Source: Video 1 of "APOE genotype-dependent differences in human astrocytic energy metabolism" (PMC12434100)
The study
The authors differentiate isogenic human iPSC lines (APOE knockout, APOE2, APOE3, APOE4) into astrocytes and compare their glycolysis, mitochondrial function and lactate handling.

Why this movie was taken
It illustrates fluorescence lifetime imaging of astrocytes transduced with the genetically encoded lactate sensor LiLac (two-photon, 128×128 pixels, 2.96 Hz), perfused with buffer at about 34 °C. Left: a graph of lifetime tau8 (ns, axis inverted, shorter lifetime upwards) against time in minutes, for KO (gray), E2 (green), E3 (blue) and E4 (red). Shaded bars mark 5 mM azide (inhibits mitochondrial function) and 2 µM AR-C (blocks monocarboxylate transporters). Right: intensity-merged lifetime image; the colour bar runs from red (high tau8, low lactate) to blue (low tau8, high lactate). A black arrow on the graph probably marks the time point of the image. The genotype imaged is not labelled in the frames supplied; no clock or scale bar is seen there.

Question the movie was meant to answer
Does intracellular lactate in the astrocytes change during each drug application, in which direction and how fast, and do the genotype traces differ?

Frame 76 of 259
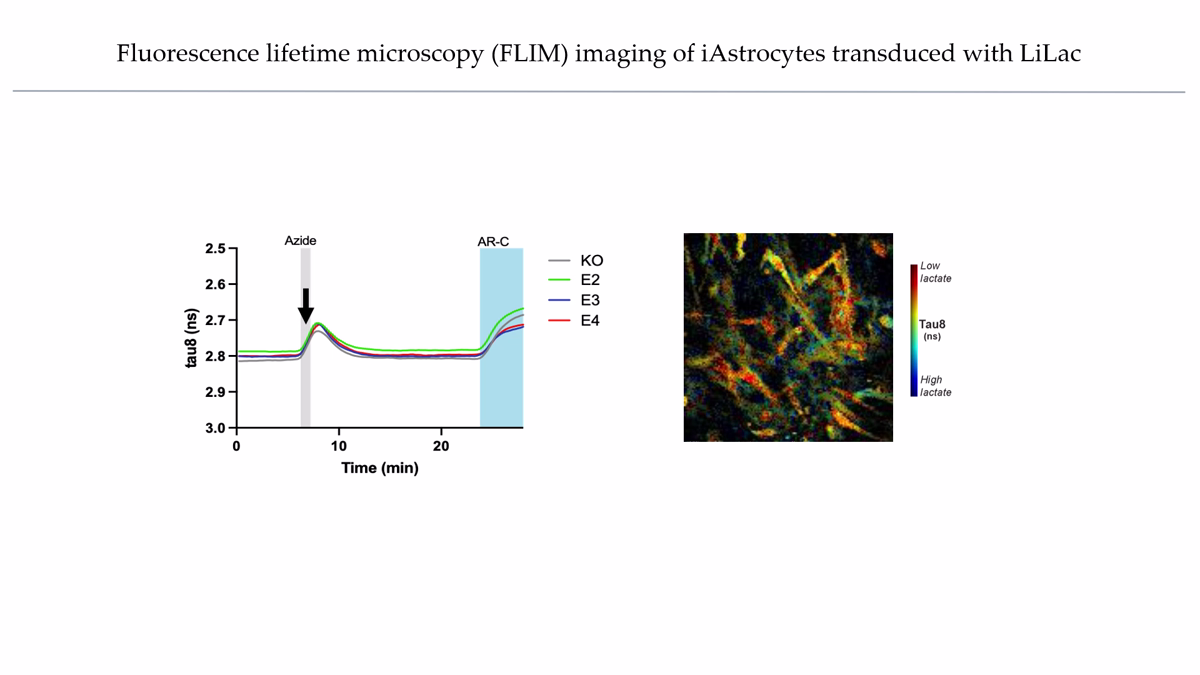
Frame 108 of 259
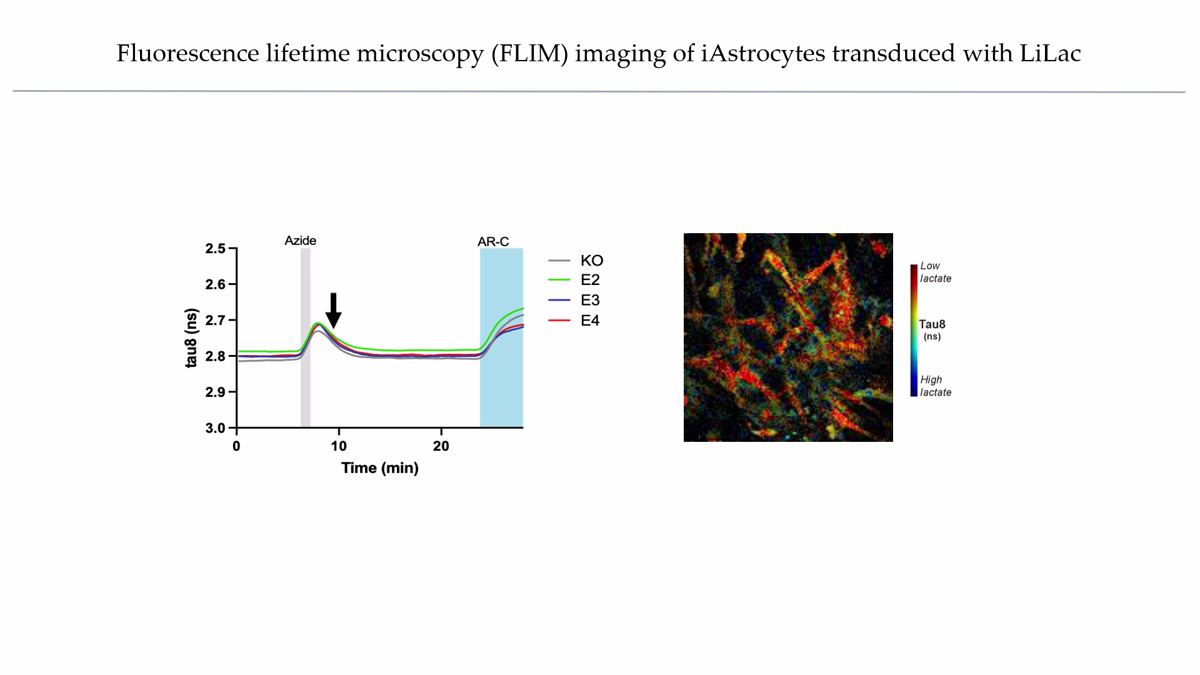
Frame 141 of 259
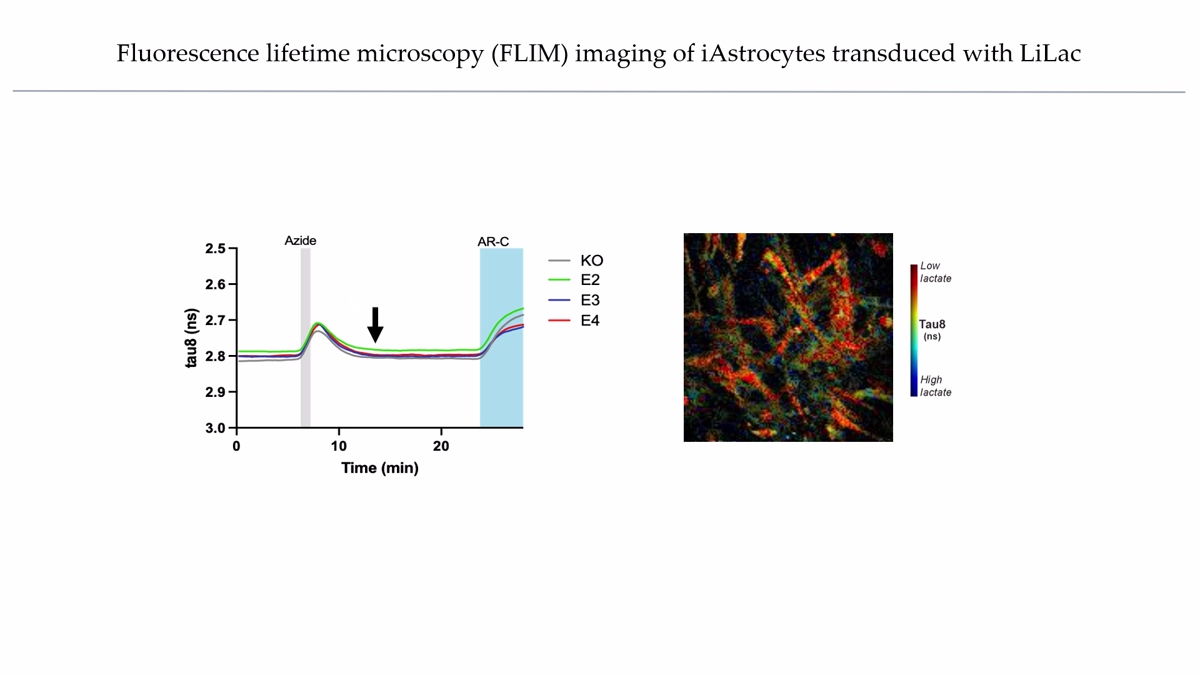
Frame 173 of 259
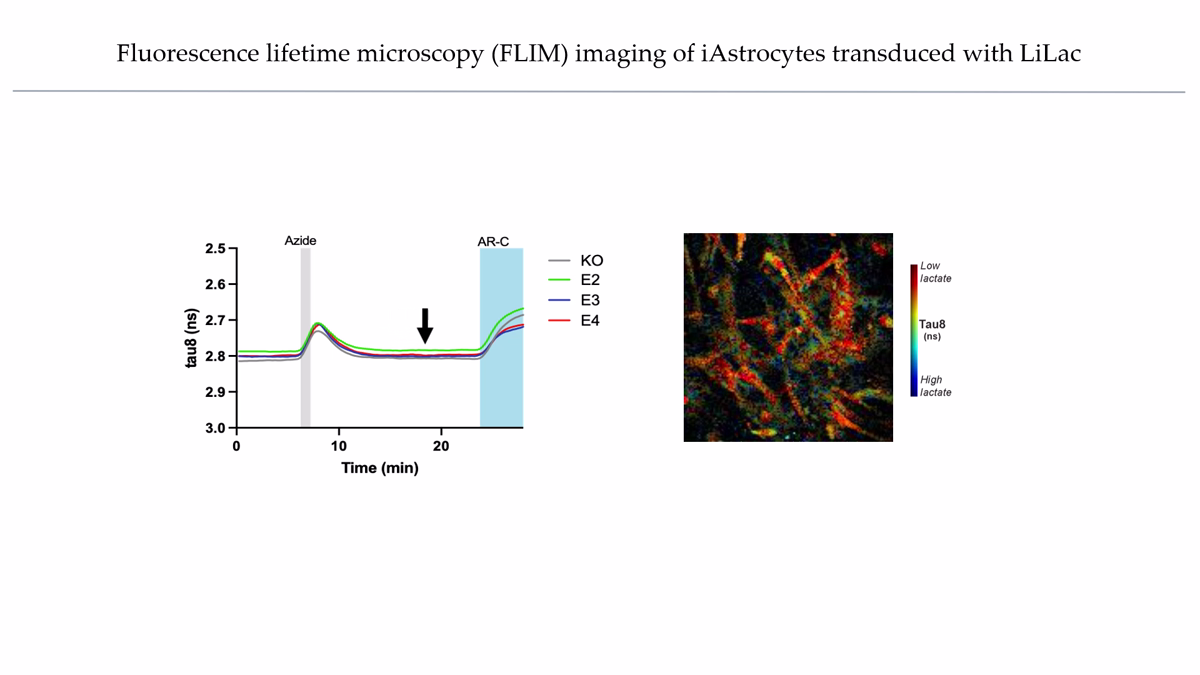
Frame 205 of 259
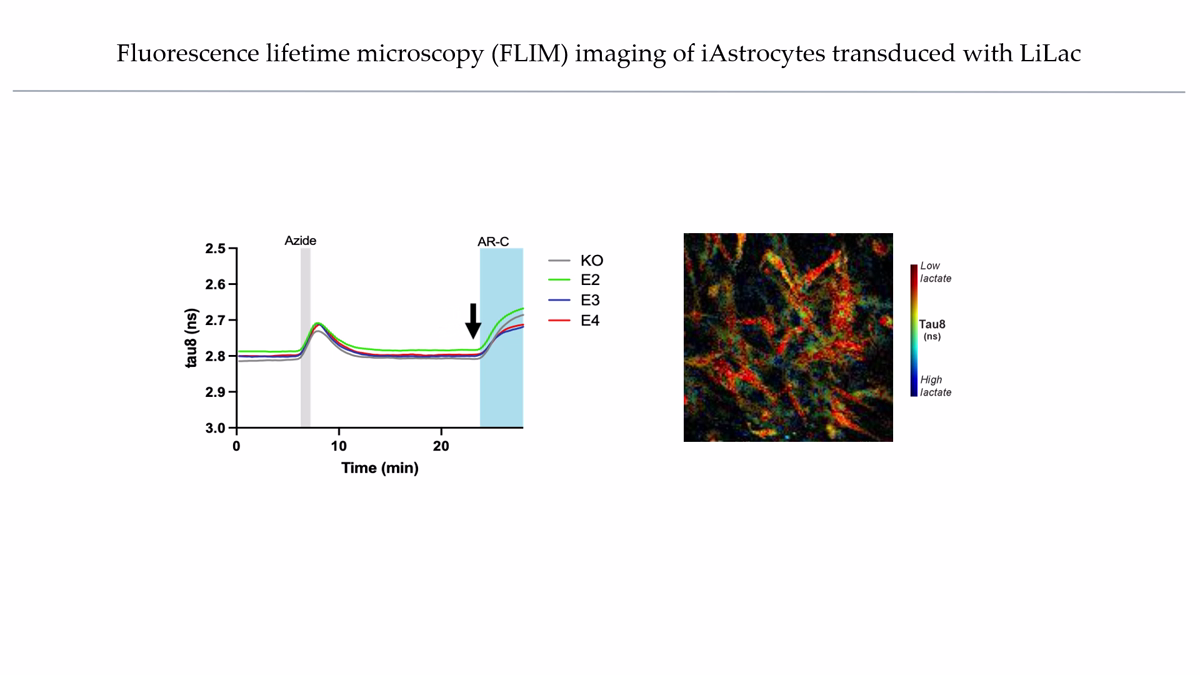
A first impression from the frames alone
Lower-edge cells barely answer azide but show among the strongest lactate trapping under AR-C. Seen: these cells change little while neighbours shift under azide (frames 76-91), then move quickly to mid or short lifetime after AR-C begins (frames 221-258). The AR-C response shows that they carry a working, unsaturated sensor. Known: azide raises lactate mainly where mitochondria were using pyruvate and NADH, whereas transporter block reveals existing net export. Inference: these cells may already run near-maximal lactate production with little mitochondrial use, perhaps as an immature, proliferating or stressed subtype. Alternatively, fast export may have hidden an azide-driven rise. The field average would hide such a class.

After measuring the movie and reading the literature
Neighbouring astrocytes answer two metabolic blockers very differently
In one dish of human astrocytes, one small round cell of 23 sampled showed no measurable lactate rise when mitochondria were blocked but the largest rise when lactate export was blocked; its elongated neighbour only partly shared this pattern, another round cell showed the opposite, and the cause is untested.

The decisive tests, azide given during AR-C and staining of the same cells, cannot be run on this movie, so the cause stays open. What can be asked is whether the cells behave as described.

When astrocytes lose mitochondrial respiration they speed up glycolysis and lactate rises; when export is blocked, lactate accumulates as fast as it was leaving. The movie applies both tests to the same cells. The first reader noticed two small lower-edge cells that seemed to ignore azide and respond strongly to AR-C.

One of them does. Of 23 sampled regions, the round cell has the smallest azide shift (0.009±0.010 colour-bar units) and the largest AR-C shift (0.263±0.009). It is the only one of 41 automatic segments with this combination, and it stays lowest or second lowest for azide over 15 window choices. The elongated cell has the second-largest AR-C shift, but it does respond to azide (0.055±0.007), and at an ordinary initial slope (1.50±0.44, median 1.76).

Common artefacts do not explain the round cell. It does not move or clip; it brightens slowly, probably by focus drift, but without the lifetime change that would be needed, and its dim surround shifts the same way under azide.

Several results count against a special cell type. Shuffling gives p=0.040 for the round cell by amplitude but 0.23 by initial slope, and 0.37 for the elongated cell, and both were chosen after looking. The two responses are uncorrelated across cells, another small round cell does the opposite, and the azide peak rests on four images. A scatter with one extreme member describes the field as well as a class would.

Two mechanisms remain. Low mitochondrial reliance fits the round cell, whose azide slope is near zero. Fast export that drains the surplus fits the elongated cell better, although two cells with similar trapping respond to azide normally and its signal did not fall quickly afterwards. Immaturity, division and stress are untested; nearly all cells in these lines are S100b-positive.

San Martin and colleagues defined this single-cell ratio in 2013, and found the contrast between glioma cells and astrocytes. The source paper plots the ratio by genotype (Figure 3I) and pictures unequal cells (Figure 3C), but no passage found discusses differences between cells; Supplementary Figure 2 plots unlabelled single measurements. What is left as new is one outlying cell, and its opposite, within one unlabelled field: a reason to reanalyse the recordings cell by cell, not a discovery.

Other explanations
1. FAST EXPORT HIDES THE AZIDE RISE (about 50% for the elongated cell, about 30% for the round one). With equal baseline lactate, larger basal production implies larger export capacity, so the same extra production gives a smaller rise (inference). For: similar baselines and top-ranking AR-C slopes (2.59, 2.35); the elongated cell starts to respond to azide at an ordinary slope (1.50±0.44, median 1.76) but reaches a small peak. Against: the round cell's initial azide slope is itself near zero (0.15±0.53); round28 and TL57 have similar AR-C slopes (2.10, 2.49) yet azide shifts of 0.075 and 0.085; the elongated cell shows no fast decline after azide (0.055 at peak, 0.036 remaining), although its baseline drifts.
2. BACKGROUND MIXING OR FOCUS DRIFT (about 10% as main cause). For: both cells were dimmer during azide than at the end, and their outlines grew. Against: the ring round the round cell (52 against 150 in the core) itself shifted by 0.047 under azide, so mixing would add a shift; brightening from base to recovery moved the lifetime the wrong way (0.786 to 0.809).
3. CHANCE EXTREME OF TWO UNRELATED RESPONSES (about 30% that nothing more is needed). p=0.040 by amplitude, 0.23 by slope, 0.37 for the second cell; post hoc choice; 4 azide images.
4. pH OR DRUG EFFECT ON SENSOR (below 5%). LiLac is reported pH-resistant; azide and AR-C did not affect Laconic in vitro, a different sensor.
5. NEIGHBOUR ENTERING THE REGION (below 5%). Centroids move about 1 pixel at most.
6. UNEVEN DRUG ARRIVAL (below 5%). A nearby lower-edge cell gives azide 0.127; AR-C onset frames 214-216 here, 212-221 for most cells.

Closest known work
NEAREST: PMC3582500 (San Martin 2013; opened). Same: azide then transporter block in the same cell, the ratio named Warburg Index, single-cell correlation plot, cells coloured by index; astrocytes answer azide strongly and block weakly, T98G glioma the reverse; AR-C155858 used on astrocytes; proposed for heterogeneous populations. Left as new: only that one cell of 23 in a single human iPSC-astrocyte field shows the no-azide, strong-block pattern beside a cell with the opposite pattern, with LiLac lifetime rather than Laconic FRET.
PMC3605549 (Barros 2013; opened). Same protocol and reading, as a technology report.
PMC9133083 (Koveal 2022, LiLac; opened). Precise, pH-resistant lifetime; suggests Laconic's cell-to-cell variability may be a sensor artefact; no azide/AR-C comparison across cells found in the passages read.
PMC4357239 (not opened, abstract). AR-C155858 inhibits MCT1 and MCT2 but not MCT4: a possible reason for cells that ignore AR-C.
PMC9599592 (not opened, title and opening). Lactate and glucose turnover in human iPSC and fetal astrocytes.

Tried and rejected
A distinct small-cell class: not supported, because the right-edge small round cell does the opposite and round28, also small and round, has a near-median azide shift. Treating both named cells alike: dropped, because the elongated cell's initial azide slope is ordinary. A first azide window set by the arrow clock missed the peak and lost the AR-C window; replaced by frame windows, then checked over 15 windows. Superpixel segmentation failed; watershed used instead. Red-end clipping as cause: rejected. Matching the field to a Figure 3C panel: no match by eye. Conversion to ns or lactate concentration: not possible from the colour bar.

